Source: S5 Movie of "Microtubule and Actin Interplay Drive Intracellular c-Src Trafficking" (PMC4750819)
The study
The authors use live confocal imaging and biochemistry in cultured cells to ask how the tyrosine kinase c-Src, carried on endosomal vesicles, is positioned in the cell, and what parts the cytoskeleton and the small GTPase RhoB play.

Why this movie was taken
It looks at RhoB-carrying vesicles together with the microtubule network. A live A7r5 cell (rat aortic vascular smooth muscle line) expresses GFP-RhoB (green) and the microtubule marker 3x-mCherry-EMTB (red). The movie's caption calls the EMTB marker GFP/green, but the main text and figure legend say mCherry/red, which matches the frames. No drug treatment is mentioned for this movie. It is a single panel, a cropped region of one spinning-disk confocal plane. The printed clock runs from 00:00 to 09:55, read as min:s; with 120 frames this is about 5 s per frame. No scale bar is visible in the first and last frames. A white arrow added by the authors marks a green spot.

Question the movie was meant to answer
How do GFP-RhoB vesicles behave over time, and what is their relation, if any, to the microtubules?

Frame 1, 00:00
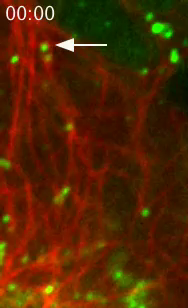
This cell moves membrane cargo along a microtubule network, and the movie asks whether vesicles carrying RhoB use those tracks. RhoB is a small GTPase anchored by lipids to endosomes and the plasma membrane. Other work links it to endosomal traffic, including delivery of c-Src, and to actin assembly on vesicles. Endosomes generally travel along microtubules by kinesin and dynein, pausing when motors detach, oppose each other or yield to actin tethers. EMTB binds along the microtubule lattice, so it reports the tracks but not their polarity or the motors.

At the start, RhoB is concentrated in discrete puncta, probably endosomes, some round and some elongated or paired, which could be tubules or touching vesicles. The microtubules form long, roughly parallel bundles with a looser mesh between them. Many puncta, including the arrowed one, lie on or beside these filaments, and RhoB is more crowded where bundles converge, perhaps toward the cell centre. Other puncta border a microtubule-poor area with diffuse RhoB signal, whose identity is uncertain. This proximity permits transport but does not prove attachment, since in such a dense network some overlap is expected by chance. Sustained movement along a filament would be stronger evidence.

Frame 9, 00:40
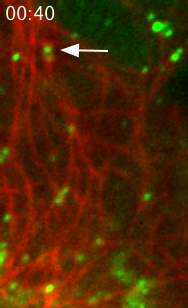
Most RhoB vesicles stay put or jiggle locally, but one now gives the first good evidence of track-based transport. The vesicle on the isolated microtubule bundle at the right barely moves for about 25 s, then travels along that bundle over the next 15 s. Such a switch from pause to run, following the filament's line, fits a motor engaging or winning over a tether; whether it is kinesin or dynein cannot be told, because EMTB does not show polarity.

The arrowed vesicle behaves differently: it shifts only slightly and closes in on its dimmer neighbour, and the two remain distinct. They may be docked, but fusion is not shown. Elongated RhoB structures pivot or look more two-lobed, consistent with flexible tubules or touching vesicles. The main microtubule bundles persist with small bends, so wholesale movement of the network does not explain the run. Vesicles newly visible among the lower bundles could have travelled there or entered the focal plane.

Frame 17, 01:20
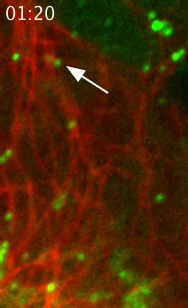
The arrowed RhoB vesicle now breaks from its long pause. Until 01:15 it creeps partly over its dimmer neighbour, then within about 5 s it shifts by roughly two vesicle diameters to the neighbour's other side. The neighbour stays behind as a separate structure, which argues against complete fusion and fits transient contact or chance overlap. So abrupt a step probably reflects a motor engaging or a tether releasing, but it is too short to show that the vesicle is following a filament.

The vesicle that ran along the right-hand bundle weakens the simple picture of persistent transport: it backs up slightly, steps sideways off the bundle by about 01:00, then stalls beside it. It may have detached or switched to a microtubule too faint to resolve. A fainter vesicle gives a second short run: it slides nearly two diameters along a thin filament by 00:55, mostly before 00:50, pauses for about 10 s, steps aside and is lost by 01:15, probably by leaving the focal plane. Most other vesicles still only jiggle while the main bundles hold their layout.

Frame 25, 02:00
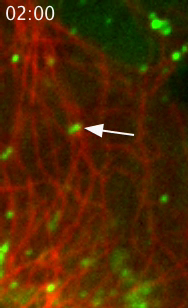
The arrowed RhoB vesicle now makes a sustained directed run, so the step at 01:20 looks like its start. From 01:20 to 01:35 it covers more than seven of its own diameters, at between two and three per 5 s, then stops beside another RhoB vesicle where bundles converge. At 01:25 it is beside the diagonal bundle, and it then follows the bundle's line to the junction. A steady one-way run without reversals is hard to explain by diffusion and fits a processive motor, though the filament carrying it is not resolved. The neighbour it left behind barely moves, so those two did not fuse.

From 01:40 the arrowed and resident vesicles move as a two-lobed pair that pivots but does not separate, suggesting docking or tethering. The lobes blur by 02:00, but fusion is unproven; the pair's RhoB signal simply equals that of the two vesicles added together. The stop has two candidate causes present at once, since early endosomes in other cells end runs both where microtubules cross and where endosomes meet (PMC4071412). Lower down, an elongated RhoB structure drifts more slowly, roughly along the filaments, while most others only jiggle.

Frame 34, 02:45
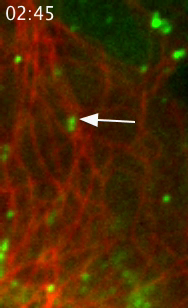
The arrowed RhoB vesicle and its partner have stopped travelling and instead swivel as a unit where the microtubule bundles converge. The pair turns one way until 02:30, swings back by 02:40, then flips nearly upright within 5 s, with little net displacement. Two lobes are clear again at 02:30 and 02:45, so the blurring at 02:00 was not complete fusion. Staying together through these turns strengthens the case for docking or tethering. One constricted endosome is also possible, but as the two arrived separately they would have had to fuse in part. Reversing rotation around a fixed site could come from motors pulling on different filaments, or from thermal swivelling about a tether; the movie cannot separate these.

Meanwhile the dimmer neighbour that the arrowed vesicle left behind at 01:20 starts after it, creeping one to two diameters toward this junction, far slower than the earlier run, which suggests intermittent or resisted transport. Among the lower filaments another vesicle moves about two diameters downward between 02:05 and 02:45, trailing a filament behind it, again slowly. At the upper right, two neighbouring vesicles close into one elongated structure by 02:15, showing contact but not proven fusion. Most others only jiggle.

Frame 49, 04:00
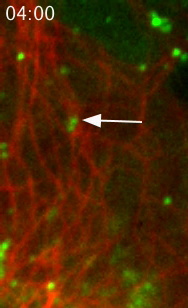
The arrowed RhoB pair stays confined to the microtubule junction and keeps swivelling. It is upright until 03:00, tips to nearly horizontal by 03:10, then rocks back and forth, ending steep at 04:00 with almost no net displacement. Two lobes can still be seen, so more than two minutes of contact has not merged them. Such confined rocking fits a local tether or opposing motors, and thermal motion remains possible.

The upper-right vesicles that had closed into one structure are resolved again by 03:00, with the smaller one now on the other side of its partner, and remain side by side, so their contact was not a completed fusion.

The arrowed vesicle's former neighbour shifts sideways by a little under its own diameter, mostly before 03:00, then stalls, weakening the case for continued transport there. Among the lower filaments, the vesicle that had moved down reverses: after 02:55 it drifts back up by between one and two diameters, dimming and smearing along the filaments by 04:00. A change of direction along the same line fits cargo carrying motors of both polarities, but a slow drift while leaving focus could also reflect a tether or filament movement. A vesicle at the left edge fades after 03:20, probably leaving focus. Most others only jiggle, although microtubules surround them: proximity to a track does not ensure travel.

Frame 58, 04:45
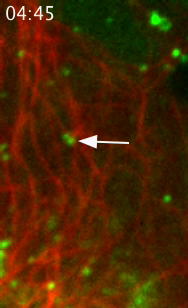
The arrowed RhoB pair breaks out of its confinement and shifts as a unit by nearly two vesicle diameters, onward in roughly the direction of its earlier run. After mostly reorienting until 04:10, it takes its largest step by 04:15, nearly one diameter, while its long axis swings to the opposite tilt. It then creeps more slowly, with further rocking, and settles by 04:40. Both lobes move together and stay distinguishable, which strengthens the case for a physical link but still allows one constricted endosome. A step, reorientation and stall fit a motor briefly winning over a tether or an opposing motor. Microtubules run close by in roughly this direction, but the pair's exact track is unresolved.

Among the lower filaments, the vesicle that had drifted up and smeared into a faint streak is compact again by 04:10, about one diameter back down the same filaments, and then nearly stops. It is probably the same vesicle, since a faint signal persists throughout; it would then have moved down, up and down again along one line. A second vesicle entering focus, or a tubule retracting, is not excluded. Most others only jiggle.

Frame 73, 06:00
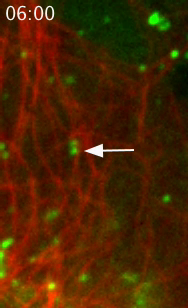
The arrowed RhoB pair now behaves like two bodies joined by a flexible link. Between 04:45 and 05:20 the brighter lobe leads, advancing about one vesicle diameter roughly in line with a faint microtubule leaving the junction. The dimmer lobe lags, so their spacing nearly doubles and a narrow gap shows at 05:20. By 05:35 the dimmer lobe has partly caught up and the leader has slipped back slightly. Thereafter the pair rocks upright with little further travel. A motor pulling the leader against a tether would produce this stretch and partial recovery. Two linked vesicles now seem likelier than one rigid, constricted endosome, although a thin unresolved membrane neck remains possible.

Two other vesicles, a faint one near the diagonal bundle and one among the lower filaments, each step about a diameter or less by 05:00, then stall. The main bundles hold their layout, so network drift does not explain these steps; brief motor engagement might.

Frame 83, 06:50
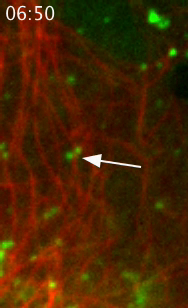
The arrowed RhoB pair stays coupled while pivoting again, with a slow advance of a little under one vesicle diameter. It remains nearly upright until 06:15, then tilts steadily from 06:25 to a shallow diagonal by 06:50. The trailing lobe swings across a nearby microtubule and overlaps its EMTB signal from 06:40, while the brighter lobe is carried to the opposite side. A lobe captured by that filament while its partner hangs off could produce this swing, but overlap is not proof of binding and thermal pivoting remains possible. The lobes stay distinct, again favouring linkage over fusion.

An isolated vesicle near the right-hand bundle steps nearly one diameter by 06:10, pauses, then drifts toward the bundle after 06:25 while dimming, probably from defocus or bleaching. This change of direction fits intermittent pulling or tethered wandering better than one sustained run.

A fine microtubule between the junction and that bundle is clearer at 06:50, through bending into focus or growth. Most other vesicles only jiggle.

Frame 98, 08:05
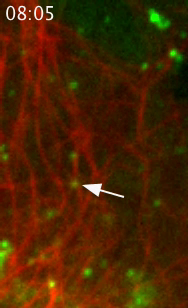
The arrowed RhoB pair finally comes apart, and one member travels along a visible microtubule. Until 07:15 the lobes stay in contact, pivoting and creeping downward by nearly one diameter. By 07:30 they line up with a fine filament running down from the junction, and one, probably the brighter, moves along it while its partner stays near the upper end. Their centre-to-centre spacing grows from just over one vesicle diameter at 07:15 to about three and a half at 07:40 and four at 07:45, with the filament spanning the gap. The traveller then almost stalls where the filament bends. It moved about three diameters in 25 s, several times slower than the run at 01:20.

This fits a motor overcoming the link and then pausing, and it is stronger evidence for track use than earlier overlap, because the filament was already in place before the vesicle moved onto it. The pair was never fully fused: two docked vesicles releasing, or a constricted endosome undergoing fission, would look alike, and an unresolved tether could remain. The traveller's dimming by 08:05 probably reflects defocus or bleaching.

At the upper right, another vesicle approaches a bright one and stays in contact from about 07:30, without proof of fusion.

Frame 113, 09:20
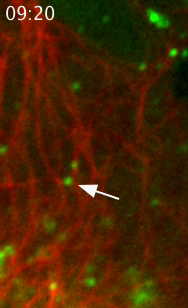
The two members of the arrowed RhoB pair draw closer again, as the one left behind follows its former partner along the same microtubule. It moves a little over one vesicle diameter down the filament by 08:30, then nearly stalls, cutting the spacing from about four diameters to under three. Its own motor or a pull from an unresolved tether could explain this; successive use of one filament strengthens the case for track-guided movement. The leader stays put until about 08:50, then by 09:10 steps sideways by nearly one diameter and brightens. The step takes it off the line of its filament into the microtubule-poor gap before the next one, so it more likely let go and shifted on a tether than changed tracks, unless a microtubule too faint to see lies there. The recovered signal shows that its earlier dimming was mainly defocus, not bleaching.

At the upper right, the touching vesicles begin to part by 08:30 and are clearly separate by 09:10, so that contact was reversible. Among the lower filaments, a faint RhoB body comes to lie against a brighter vesicle by 08:30; the bright one then shifts down about a diameter and they partly separate, without evident fusion.

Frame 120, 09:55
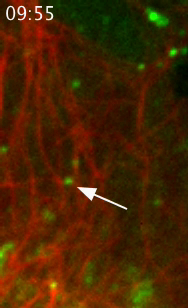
The arrowed RhoB vesicle ends the movie parked in the gap between two microtubules, moving no more than the usual jiggle for 35 s. It lies well short of the neighbouring filament it stepped toward, and closer to the one it left, where EMTB signal is low. So it is held without visible overlap with a track. This makes free wandering less likely and favours a tether, or a microtubule too faint to resolve; capture by the neighbouring filament is not shown. Its former partner stays on the original filament, slips back by less than half a diameter, and dims after 09:40, probably from defocus. The widening gap gives no sign of a tether pulling the two together.

Lower down, the faint RhoB body and the bright vesicle look like one elongated structure by 09:40, curved beside a bent microtubule, then dim; contact or a tubule is possible, fusion unproven. A diffuse vesicle to the left drifts nearly one diameter by 09:40, then stalls.

Across the movie, RhoB vesicles mostly dwell near microtubules and only occasionally run along them. This supports intermittent, track-guided transport, but the motors and tethers remain inferred.

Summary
RhoB marks vesicles, probably endosomes, that share the cytoplasm with a dense microtubule network. Endosomes generally move along such tracks by kinesin and dynein, in short runs between longer rests (PMC4071412); here motors and tethers are inferred, not seen. Most RhoB vesicles dwelt near microtubules and only jiggled, while a few moved in short bursts. One ran along the right-hand bundle by 00:40, then left it by about 01:00. The arrowed vesicle broke from a pause at 01:20, ran more than seven diameters by 01:35 along the line of a bundle, and paired with a resident vesicle at a microtubule junction. The dimmer neighbour it left behind crept after it in small steps. The pair swivelled at the junction for minutes, shifted onward at 04:10–04:40, stretched and partly recovered by 05:35, and two lobes kept reappearing. Meanwhile a vesicle among the lower filaments moved down by 02:45, drifted back up by 04:00, and was probably down again by 04:10. By 07:40 one member of the pair had moved away along a visible filament, and its partner partly followed by 08:30. The leader stepped sideways off that filament by 09:10 and stayed in the gap beside it to 09:55. The main bundles bent but kept their overall layout.

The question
RhoB vesicles alternate long, confined dwelling with brief directed movement, and the clearest movements follow microtubules. The best evidence is the separation along an already visible filament at 07:15–07:45, with the partner following by 08:30; the run along the isolated bundle by 00:40 and the arrowed run at 01:20–01:35 support it. Speeds differ several-fold, and one vesicle probably reversed along the filaments at 02:05–04:10. Overlap in single frames such as 00:00 is weak evidence, because some is expected by chance in so dense a network. The movie therefore answers partly: it describes the behaviour well and supports intermittent, track-guided transport. It does not show that microtubules are required, which motors act, the direction relative to microtubule polarity, or whether actin holds the paused vesicles.

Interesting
1. The arrowed pair stayed together from about 01:40 to 07:15 without merging, and its lobes stretched apart and partly recovered (04:45–05:35). This could be two docked endosomes, or endosomes that partly fused after meeting and later underwent fission at a thin neck. Their combined RhoB signal stayed near the sum of the two, which fits either. I am confident of the coupling, not its nature. Super-resolution or correlative electron microscopy, or photobleaching one lobe and watching for recovery from the other, would help.

2. The pair lingered where bundles converge, rocking at 02:45–04:00. In other cells early endosomes end runs where microtubules cross, where endosomes meet, and at ER contacts, while actin disruption changes run and rest behaviour little (PMC4071412). Here a crossing and an encounter coincide, so either could have stopped the run; whether actin holds RhoB vesicles is open. Confidence is low, from essentially one case. Mapping pauses against crossings in many cells, with actin and ER markers and dynein or kinesin inhibition, would test this.

3. Two vesicles left their tracks sideways after a run and then stayed beside them: the right-hand one by 01:00 and the leader by 09:10. Neither reached another visible filament. Motor release followed by tethering is plausible, but a faint unseen microtubule could also hold them. Faster volumetric imaging with actin and plus-end markers could distinguish these.

